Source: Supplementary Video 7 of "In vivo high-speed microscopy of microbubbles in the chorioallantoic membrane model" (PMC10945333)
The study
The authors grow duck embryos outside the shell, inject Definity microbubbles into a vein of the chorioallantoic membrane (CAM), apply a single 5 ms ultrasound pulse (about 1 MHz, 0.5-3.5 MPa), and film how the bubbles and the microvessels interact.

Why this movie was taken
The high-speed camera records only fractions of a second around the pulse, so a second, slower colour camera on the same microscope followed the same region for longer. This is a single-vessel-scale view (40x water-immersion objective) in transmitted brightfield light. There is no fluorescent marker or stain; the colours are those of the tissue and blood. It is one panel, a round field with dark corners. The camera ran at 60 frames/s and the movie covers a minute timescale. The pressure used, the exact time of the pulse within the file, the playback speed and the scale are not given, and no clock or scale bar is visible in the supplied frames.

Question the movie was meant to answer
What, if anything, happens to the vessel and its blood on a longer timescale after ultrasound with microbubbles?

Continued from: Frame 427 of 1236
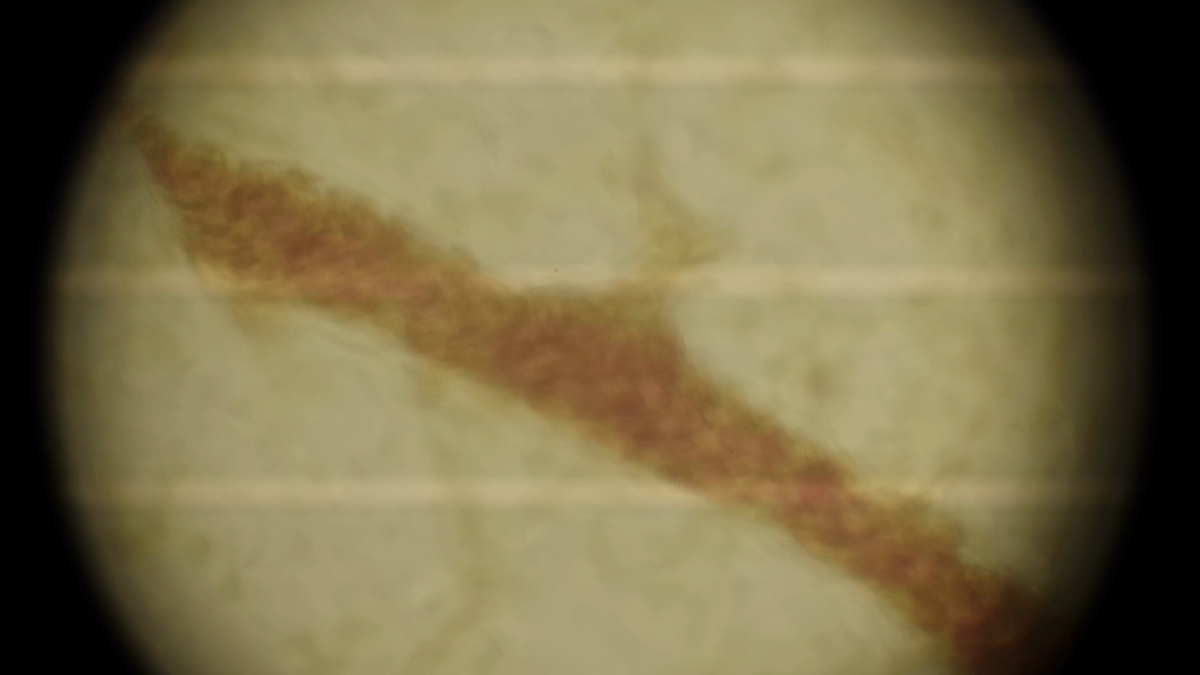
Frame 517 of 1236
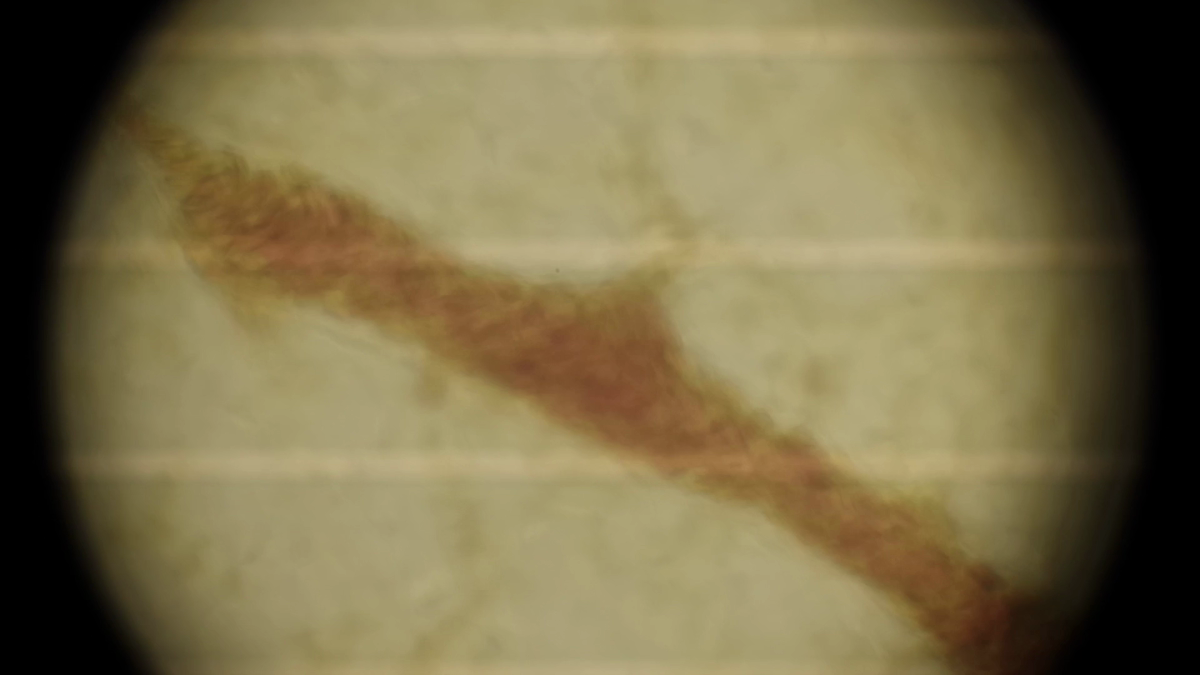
The outer far limb tightens to its narrowest so far, about a third of its engorged width, and the blood slows again. Over this interval (about a second and a half if playback is real-time), the cells advance only about two trunk widths per second in both limbs. The streaks that now lie along the limb beyond the junction are therefore probably oval cells aligned with a slow stream, not blur from faster flow. The trunk upstream of the junction stays constricted, at little more than half its engorged width.

Dense blood arriving from the far limb refills the cell-poor margin at the branch mouth, so that margin was a passing plasma-rich stream rather than a wall change. The branch's outer limbs and the opposite vessel remain nearly empty of cells, which fits low pressure in the trunk or narrowing of their own mouths.

The junction keeps gaining red cells while those cells keep moving through it, at about half the speed in the limbs. That supports packing in a wide, slow segment between tighter ones and argues against a clot. The tinted patch beside the far limb is unchanged.

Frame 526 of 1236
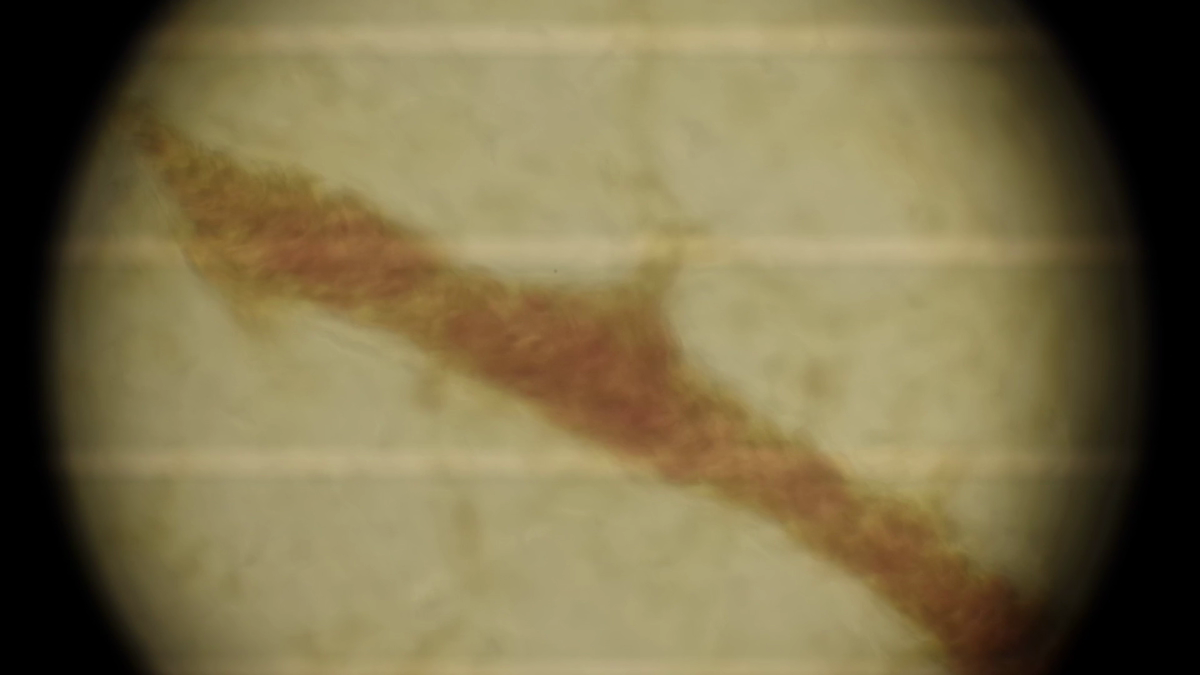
Red cells keep advancing through the trunk in a slow, orderly stream. In this short interval (about 150 ms if playback is real-time), nearly the same pattern can be followed from frame to frame: it shifts along the far limb, through the junction and into the limb beyond by about a third of an engorged trunk width in the limbs and less in the junction. The change from streaks to clumps beyond the junction and the clearer pale gap upstream of it are therefore mostly travelling variations in red-cell packing, with no change in speed.

The branch mouth thins as dense cells leave its corner, and a faint strand joins the stem to the trunk, so plasma-rich blood again lies at the fork; whether the branch supplies or receives it is unclear.

The narrowed stretches, at the outer far limb and just upstream of the junction, keep their width over so short a time. The tinted patch beside the far limb is unchanged too. No stationary plug interrupts the moving cells.

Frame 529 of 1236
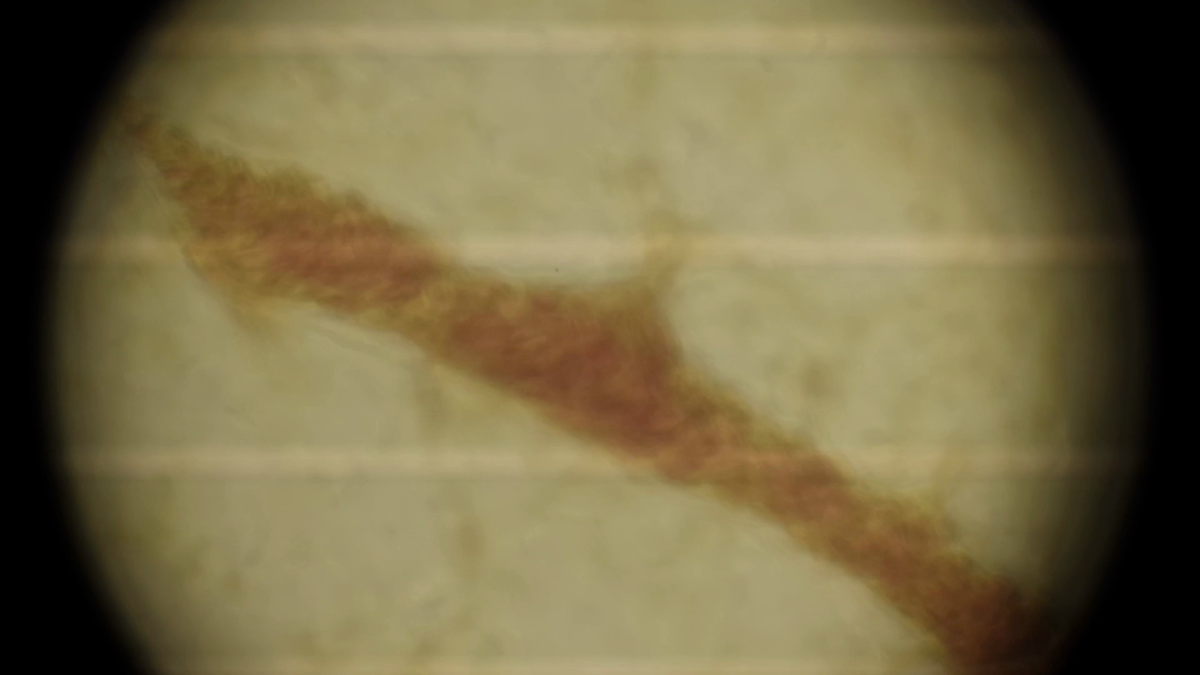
The same red-cell groups can be recognised across this very short interval (about 50 ms if playback is real-time), and they have edged forward: from the far limb toward the junction, and from the junction into the limb beyond. The step is small, a few hundredths of an engorged trunk width, and smaller than the neighbouring steps, probably because the camera's frames are unevenly spaced in the file. It therefore confirms the direction of flow but should not be read as a further slowing.

The whole field, stroma included, dims slightly at once. That is a change of lighting or exposure, not more blood: the cells, the surrounding tissue and the vessel's outline continue without a jump.

The trunk keeps its constricted waist upstream of the junction and its tapered outer far limb, and the tinted patch beside that limb does not change. No new injury or vessel response appears here.

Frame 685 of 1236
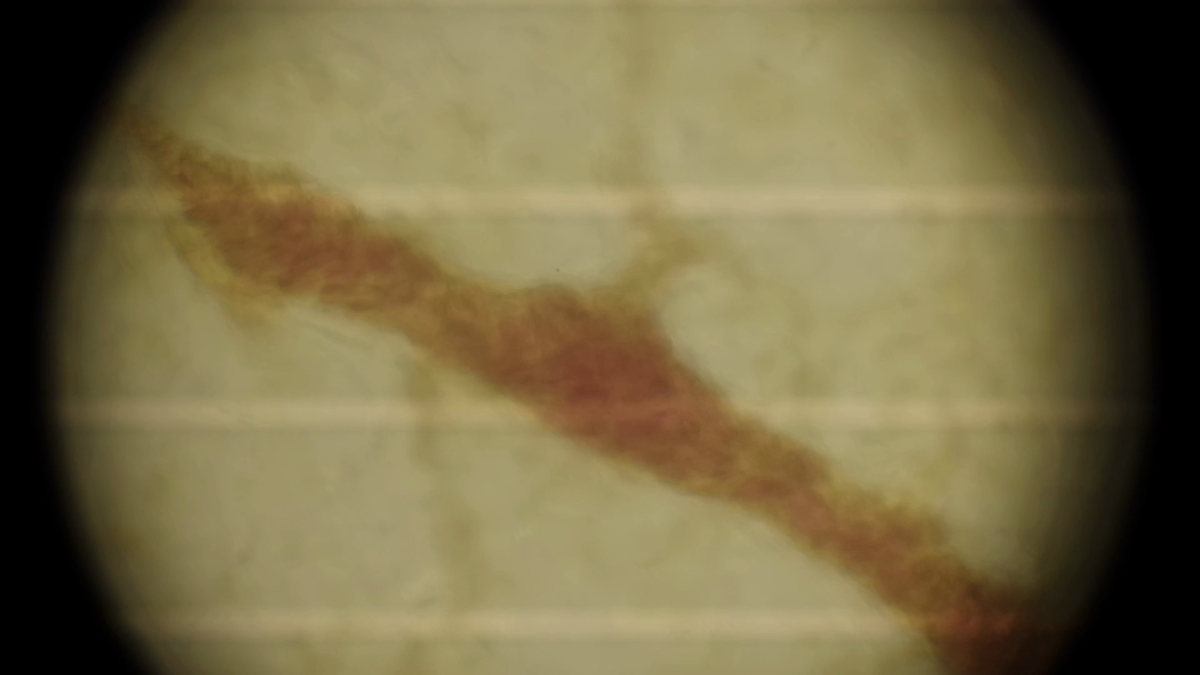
The trunk's flow falls to its slowest while red cells become increasingly packed in the junction. Over this interval (about 2.6 seconds if playback is real-time), cells advance about two trunk widths per second in the far limb, slightly less in the limb beyond and only about one in the junction, always in the same direction. Compared with the first speeds that could be followed, soon after the filling, this is a drop of about five-fold.

The dense core keeps its place, but individual groups move through it. It is therefore not a fixed clot or aggregate; cells slow and crowd where the lumen is wide, between a constricted waist upstream, now about half its engorged width, and a narrower limb downstream. The outer far limb stays tightly tapered.

The branch keeps a thin, dilute link to the trunk, which strengthens a little, and one outer limb shows a more continuous strand. On the opposite side the small vessel is at its faintest, then shows a small plug of cells at its mouth and a fuller strand by the end. The tinted patch beside the far limb stays where it was, neither washed out nor spreading.

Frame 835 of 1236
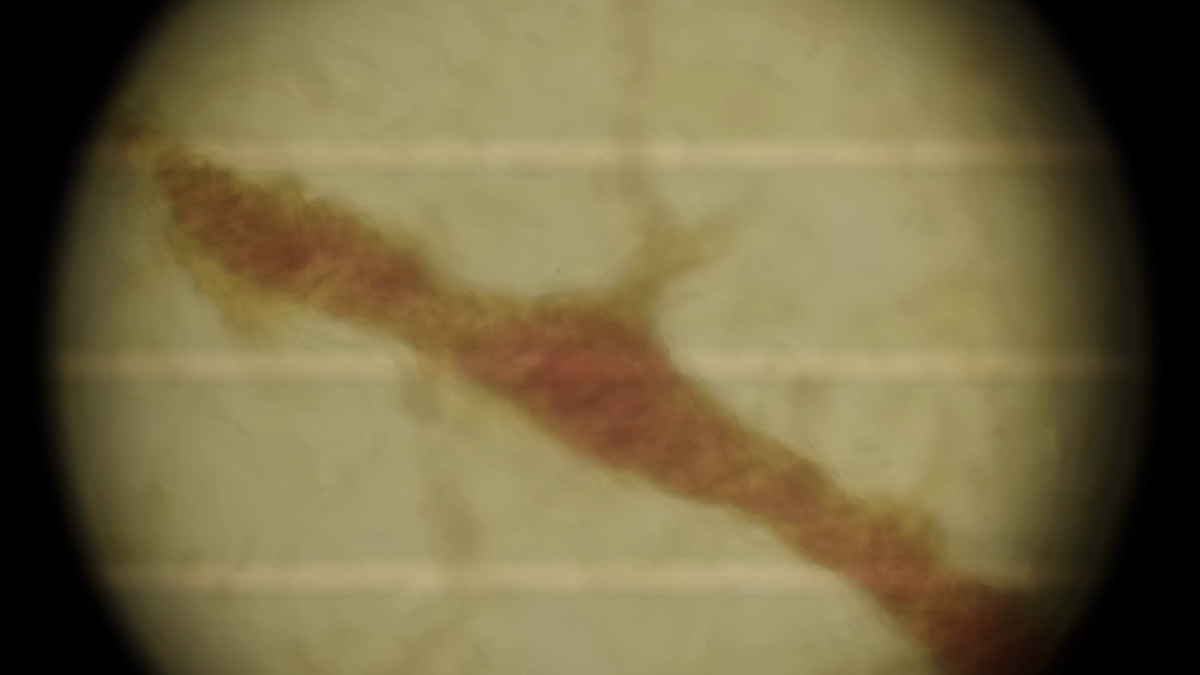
Blood keeps passing steadily through the constricted trunk. Over this interval (about 2.5 seconds if playback is real-time), red-cell groups can be followed out of the far limb, through the waist and the dense junction, and into the limb beyond, at about two trunk widths per second in the far limb and half that in the junction. The large pattern looks stationary because it belongs to the vessel's shape: the waist is narrow, the junction is wide, and cells stream through both.

The waist itself tightens a little more, to less than half of its engorged width and clearly below its size before the filling, which favours a sustained local constriction. The outer far limb, by contrast, begins to ease open slightly, and the limb beyond holds its width.

The branch's outer limbs fill alternately, and by the end dilute red cells join both to the trunk through the stem, so the branch is open and regaining some cells. The opposite vessel breaks into faint patches. The tinted patch beside the far limb persists without spreading, so any hemorrhage there remains contained.

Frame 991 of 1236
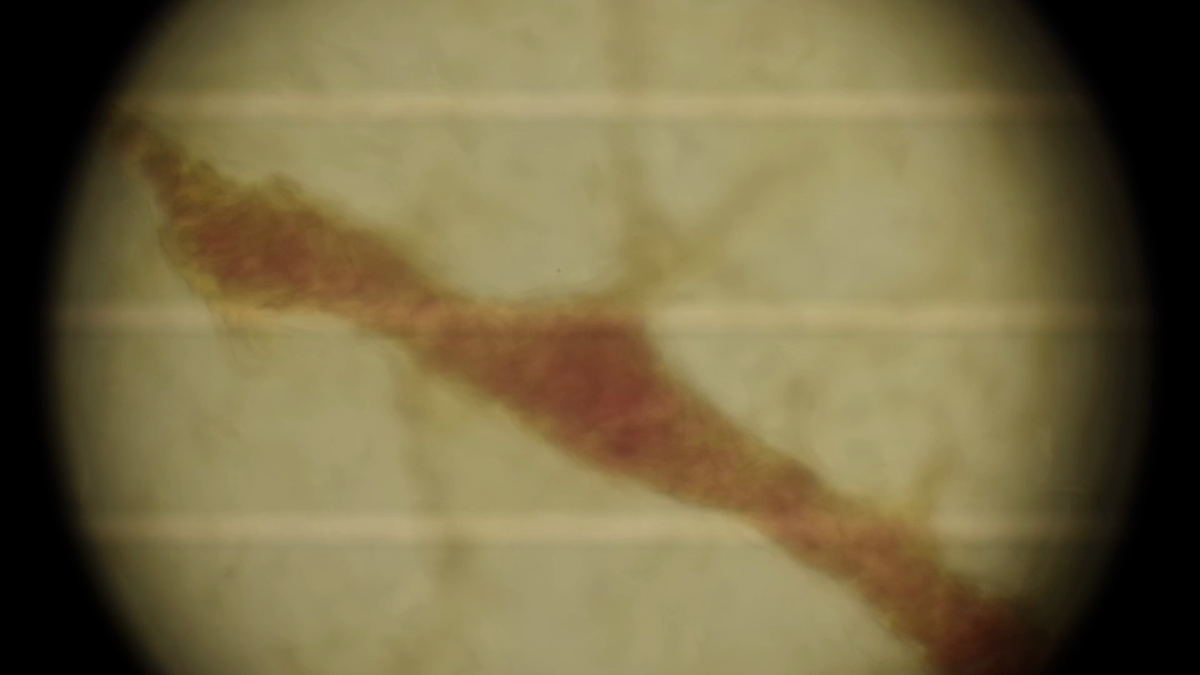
Flow through the trunk begins to quicken slightly while its constriction persists. Over this interval (about 2.6 seconds if playback is real-time), cells in both limbs move about a fifth to a third faster than before, in the unchanged direction from the far limb through the junction. The outer far limb also reopens a little, so an easing of that upstream narrowing may be letting more blood in.

The waist between the far limb and the junction gains cells and looks more continuous, but its width stays at about 45% of the engorged value; it is a lasting narrowing carrying variably packed blood. The dense core reshapes and extends toward the branch mouth as cells move through it, which fits crowding in a wide, slow segment rather than a clot.

One outer limb of the branch carries a longer, thin strand and the opposite vessel regains a faint connection, so both side paths are receiving cells again. The pale, wispy patch beside the far limb stays put. It is most simply a small amount of escaped blood held beside the wall, though a side-vessel stump can't be excluded.

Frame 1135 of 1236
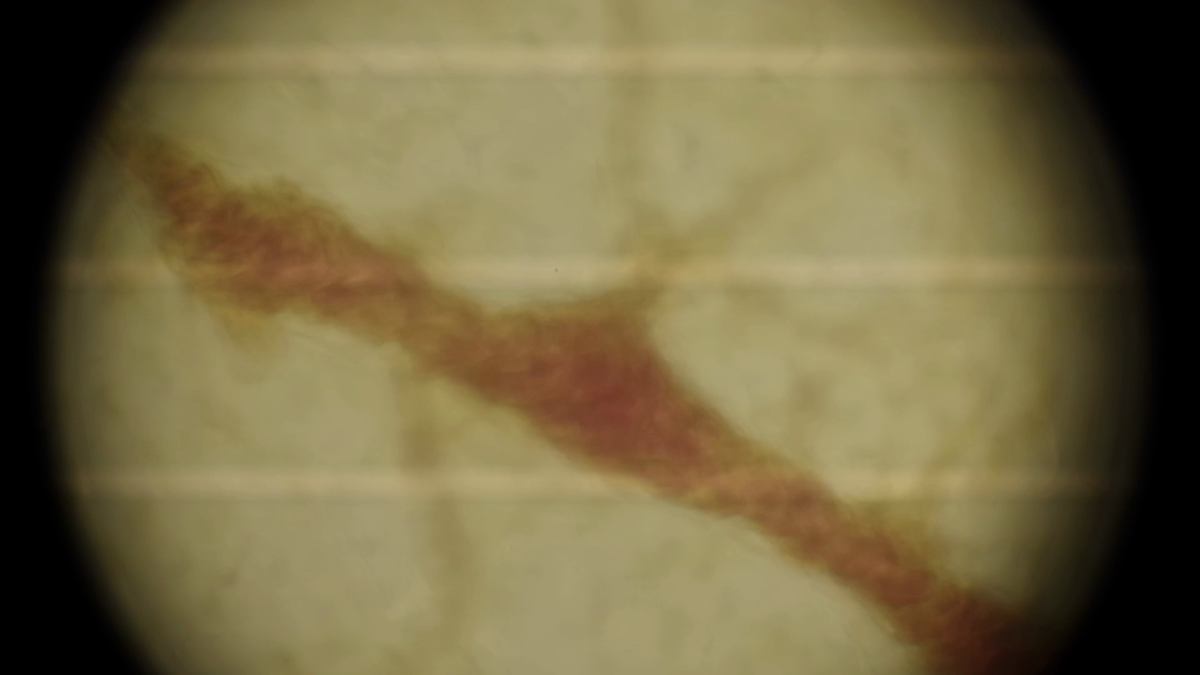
The trunk stays constricted at its waist while flow partly recovers upstream. Over this interval (about 2.4 seconds if playback is real-time), the waist loses red cells, then regains some, but its width barely changes. Cells pass through it faster than through the wide junction just after it, as a continuous stream should. The outer far limb widens further, to a little over half of its engorged size, so the tightest upstream stretch is relaxing.

The far limb's cells lie in resolved streaks, probably oval cells aligned with or loosely stacked in the stream. The dense junction core keeps its place as cells move through it, so it isn't a rigid clot.

The opposite vessel fills intermittently and ends with a clearer strand reaching the trunk. The branch's link to the trunk is dilute.

The tinted patch beside the far limb shows a rounded lower border, but its density has not grown, so this looks like the same small pocket seen more clearly. It lies outside the main stream and isn't washed away, which favours contained hemorrhage; a blind side-vessel stump would look similar.

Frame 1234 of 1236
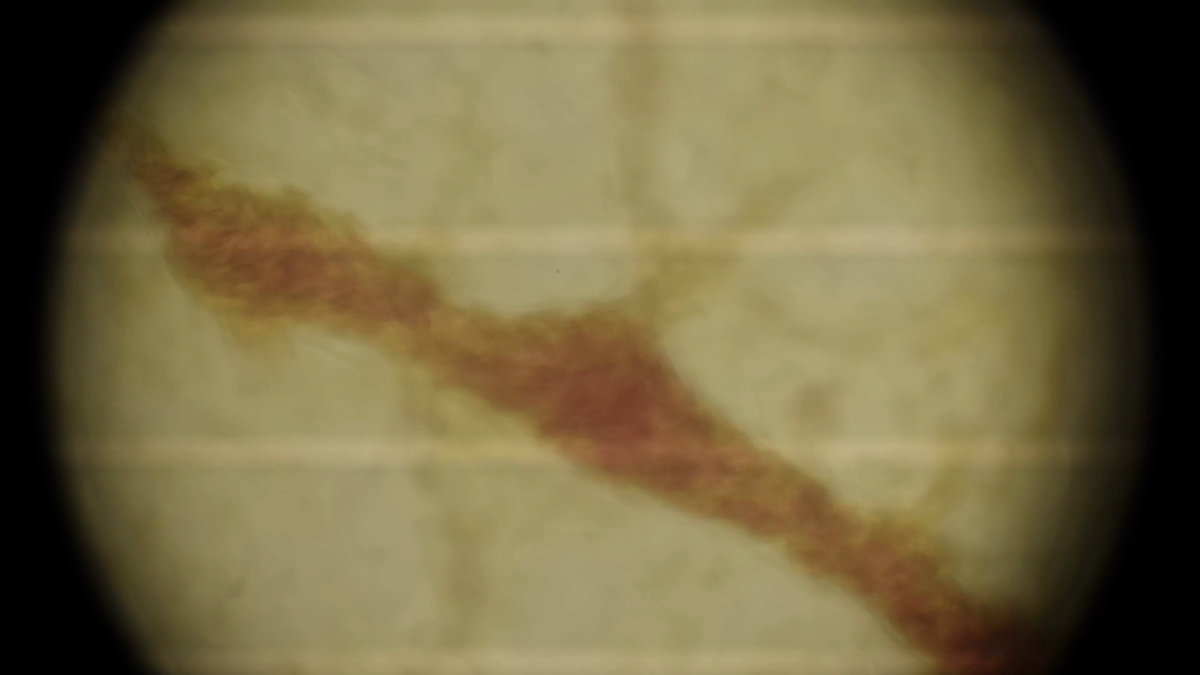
The movie ends with the trunk perfused but locally constricted. In this last interval (about 1.6 seconds if playback is real-time), the waist beside the junction is at its narrowest, a little over 40% of its engorged width and well below its size before the sudden filling, while the junction and the middle of the far limb stay wide. Blood still runs from the far limb through the junction into the limb beyond. In the far limb it moves about twice as fast as at its slowest, but still at less than half of the first speed that could be followed.

The dense core keeps its place as cells slip through it more slowly than in the limbs, so it is crowded blood in a wide segment, not a clot.

The branch's outer limbs and the opposite vessel carry more cells than in the middle of the movie, so the side paths are partly refilled. A small rounded spot beyond the branch darkens, probably cells in a capillary.

The tinted patch beside the far limb remains without spreading, consistent with a small, contained hemorrhage. Because the pulse isn't marked, ultrasound is the likely rather than the demonstrated cause; plasma leakage would be unseen.

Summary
The chorioallantoic vessels carry nucleated red cells driven by the embryonic heart, and haemoglobin makes the blood visible through a nearly transparent wall. Times assume real-time playback at 60 frames/s, about 20.6 s in all.

At first the trunk's mottled red-cell column moved too fast to follow. At about 0.8 s (frame 49) it became about a third to a half wider and denser within some 50 ms, while the tissue around it stayed still and sharp. Once the blood could be followed (frames 70-91), it ran from the far limb through the branch junction into the limb beyond, and kept that direction to the end.

From about 1.5 s the trunk narrowed steadily (frames 91-358) and the flanking tissue was drawn in on both sides, so the wall itself probably closed. The narrowing was uneven. The limb beyond returned roughly to its starting width; the waist upstream of the junction shrank to a little over 40% of its engorged width, below its starting size; the outer far limb tapered to about a third, then partly reopened (frames 685-1135). The junction and the middle of the far limb stayed wide. Flow slowed about five-fold from the first measurable speeds (frames 91-103) to its minimum (frames 600-760), then roughly doubled in the far limb by the end. The side vessels lost cells and partly refilled on a similar schedule. A blood-tinted patch appeared beside the far limb by about 4 s and stayed.

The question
Yes: on a scale of seconds the vessel fills abruptly, then constricts locally and carries much slower blood. The constriction lasts to the end of the movie at the waist and eases partly at the outer far limb. The patch beside the far limb grew early (frames 130-340) and then stayed put without spreading, as a small contained hemorrhage would; a side-vessel stump is not excluded. The authors describe this movie as local vasoconstriction from microbubble activity with induced hemorrhage, and the vessel's behaviour fits that. No clot is seen: red cells keep moving through the dense junction core.

The pulse is not marked, bubbles are not seen, and there is no untreated control, so the cause rests on timing and on the authors' account. Plasma leakage would be invisible.

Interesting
1. The vessel constricts at two sites while the segments between them stay wide (frames 358-1234). This could be local contraction where bubbles acted, or wall damage at the sites that stay open. I am confident of the pattern, not of its cause. The CAM is not innervated [PMC8067367], so a nerve reflex is unlikely. High-speed images of where bubbles collapsed, matched to the constricted sites, and a blocker of contraction would test it.

2. Red cells crowd in the wide junction, where they move about half as fast as in the limbs (frames 529-1234). Crowding in a slow, wide segment explains it without a clot; cells trapped by the constrictions could add to it. My confidence is fairly high. Depth-resolved velocity and red-cell density measurements would settle it.

3. The outer far limb reopens as the far limb's flow recovers (frames 685-1234). Relaxation may let blood back in, or returning pressure may push the wall open. My confidence in the order is low. Longer recording with pressure or heart-rate measurement, plus a circulating fluorescent dextran to test the patch for leakage, would separate these.

